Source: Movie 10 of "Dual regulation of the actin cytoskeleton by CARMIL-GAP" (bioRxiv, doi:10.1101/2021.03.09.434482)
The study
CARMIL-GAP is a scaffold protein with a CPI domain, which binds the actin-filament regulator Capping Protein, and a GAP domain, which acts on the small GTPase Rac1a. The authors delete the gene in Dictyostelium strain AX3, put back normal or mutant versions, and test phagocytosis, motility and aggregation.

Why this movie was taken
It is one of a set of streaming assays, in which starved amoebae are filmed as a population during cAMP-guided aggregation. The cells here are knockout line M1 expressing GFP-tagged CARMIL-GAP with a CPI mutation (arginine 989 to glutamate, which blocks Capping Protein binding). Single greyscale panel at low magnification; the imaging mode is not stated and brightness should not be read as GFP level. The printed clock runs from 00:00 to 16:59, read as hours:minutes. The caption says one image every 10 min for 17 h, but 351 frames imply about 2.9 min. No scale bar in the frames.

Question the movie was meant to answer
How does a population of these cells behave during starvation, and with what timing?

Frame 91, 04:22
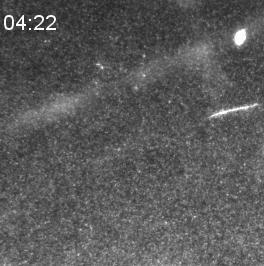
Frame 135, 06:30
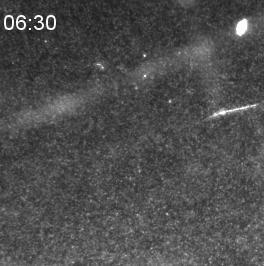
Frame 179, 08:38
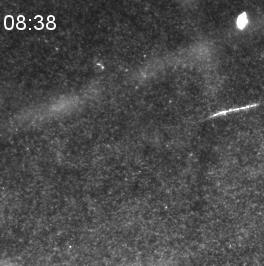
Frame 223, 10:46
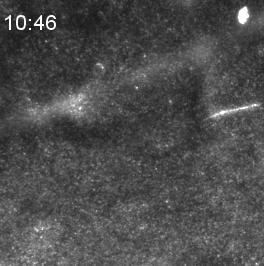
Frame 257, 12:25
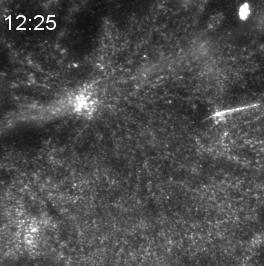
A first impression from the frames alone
Wave period lengthens as aggregation proceeds. From the notes' brightness analysis: waves recur about every 10 min at 04:22-08:38, about 14-15 min at 10:46-13:30, and about 16-17 min in the fan later. Known: cAMP waves usually speed up toward aggregation. Inference: relay recovers more slowly here, perhaps through altered actin feedback, delayed gene expression, or thinning of the lawn between strands. Slowing in the fan while the lower centre runs at 12-13 min points to local control rather than a drift of temperature or clock.

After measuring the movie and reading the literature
Mutant amoeba waves slow down, not speed up
In one film of starving amoebae carrying a CARMIL-GAP that cannot bind Capping Protein, the waves that gather the cells come further apart (about 9 to 15 minutes over some four hours), whereas in the one normal film they appear to speed up so much that the camera makes them seem to slow down and run backwards.

Starving Dictyostelium gather by following cAMP waves, visible at low magnification as moving bands of changed light scattering. In normal cells the interval shortens as aggregation proceeds, to about 2-4 min. The first reader saw the reverse. At one frame per 2.9 min, anything faster than 5.8 min folds to a falsely long period, so the question is whether the slowing is real.

What cannot be tested comes first: there is one film per genotype, no cAMP reporter, no temperature record and no faster sampling, and the rescue film flickers too much to judge.

In the CPI-mutant film the dominant period is about 9 min at 8.2 h and 14-16 min from about 10 h. Of 9 regions, 7 had significant peaks at both 8.2 and 12.6 h and all 7 lengthened. Parts of the claim weaken. The 10 min signal at 4-6 h is faint, without wave geometry or cell motion. The change is not steady: the lower-left domain slows from 8.7 to 16-19 min before streams form, then quickens to 9.4 min, while the fan stays near 14-16 min. Two regions gave stray short periods.

Direction tests folding: real waves leave a centre; waves folded once seem to enter it. Here they leave 2 of 2 centres (up to 0.98 of the signal, though ambiguous at the hub early), and texture steps inward at the wave period in 11 of 12 site-windows. Wild type shows the opposite: its apparent period shortens from 10 to 6 min, then seems to lengthen to 7-8 min while waves seem to enter the centre. That is best read as folding of waves quickening to about 5 min, so the control only superficially shows the same slowing.

The knockout (6 to 13 min) and GAP mutant (8 to 17 min) also lengthen in appearance, making 3 of 3 deficient films. But their direction evidence is weak: texture moves against the waves, yet whole-field drift is as large as that effect, late wave-locked motion equals the shuffled level, and a second reversal test was uninformative. Folding remains possible there.

The source paper reports delayed or absent streaming but, in Fig. 6 and the passages checked, no wave period. The nearest precedent is latrunculin or strong adhesion, which lengthen the period through weaker relay. What is left as new is progressive slowing within one population. Its cause is untested, and a wave speed near 37 um/min is oddly low and keeps a 2.45 min alias alive. Filming every 20 s at 8-14 h would settle it.

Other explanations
(1) Reversed alias of a shortening period (4.4 to 3.6 min): best reading of WT; contradicted in the CPI film by outward waves at 2 of 2 centres, though the hub is ambiguous before frame 230; about 10%. In knockout and GAP films it remains open, about 40%. (2) Higher alias (2.2-2.5 min true), which keeps direction: favoured by the odd 37 um/min speed (2.45 min would give about 225); against it, inward displacement is modulated by 60-117% of its mean where averaging over 2.9 min should allow at most about 30% (calculation, open to tracking bias); about 10%. (3) Wrong clock: a 10 min interval rescales all periods but leaves the trend, and would make a 58 h film; under 5%. (4) Cooling or drying: no record; against, films change at different hours and the lower-left centre quickens while the fan does not; about 10%. (5) Takeover by slower domains: the lower-left domain itself slows, but the hub spiral that captures the fan contributes to the whole-lawn curve. (6) Lawn thinning between strands: lengthening precedes strands, so it cannot be the main cause.

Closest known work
Nearest: PMC4938087 (opened by passages): latrunculin or strong adhesion lengthens the dark-field/cAMP wave period (6 to 7.4 min; about 30% on poly-lysine) through weaker relay. Same: disturbed actin with longer period. New here: lengthening within one population over hours, to about 15 min, in a CARMIL-GAP mutant line. PMC10027319 (opened by passages): wild-type waves quicken to one per 3-4 min with spirals; opposite trend. PMC6478855 (opened by passages): period falls from 8 to 2-3 min; some mutants switch between slow and fast signalling. PMC6345914 (opened by passages): period shortens in loose mounds, lengthens in tight mounds, a later stage. PMC9270954 (opened by passages): published source paper, no period analysis found.

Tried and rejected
Divergence-skew test of wave fronts for time reversal: right on synthetic waves, but mixed sign and near zero in most real windows, including knockout and GAP films, so it gives those films no support. Movie 5: whole-frame flicker; after median subtraction 6.2-7 min early, 7.5-7.7 at 9.7-10.4 h, then scattered, not direction-tested. Displacement is probably biased low (about 1 um per frame), so only sign and modulation were used; static-texture controls rule out brightness bias but not image drift. Drift-corrected displacement was not run in any film; the WT cell-motion sign is also uncorrected, so the WT reading rests on the inward geometry in a check.

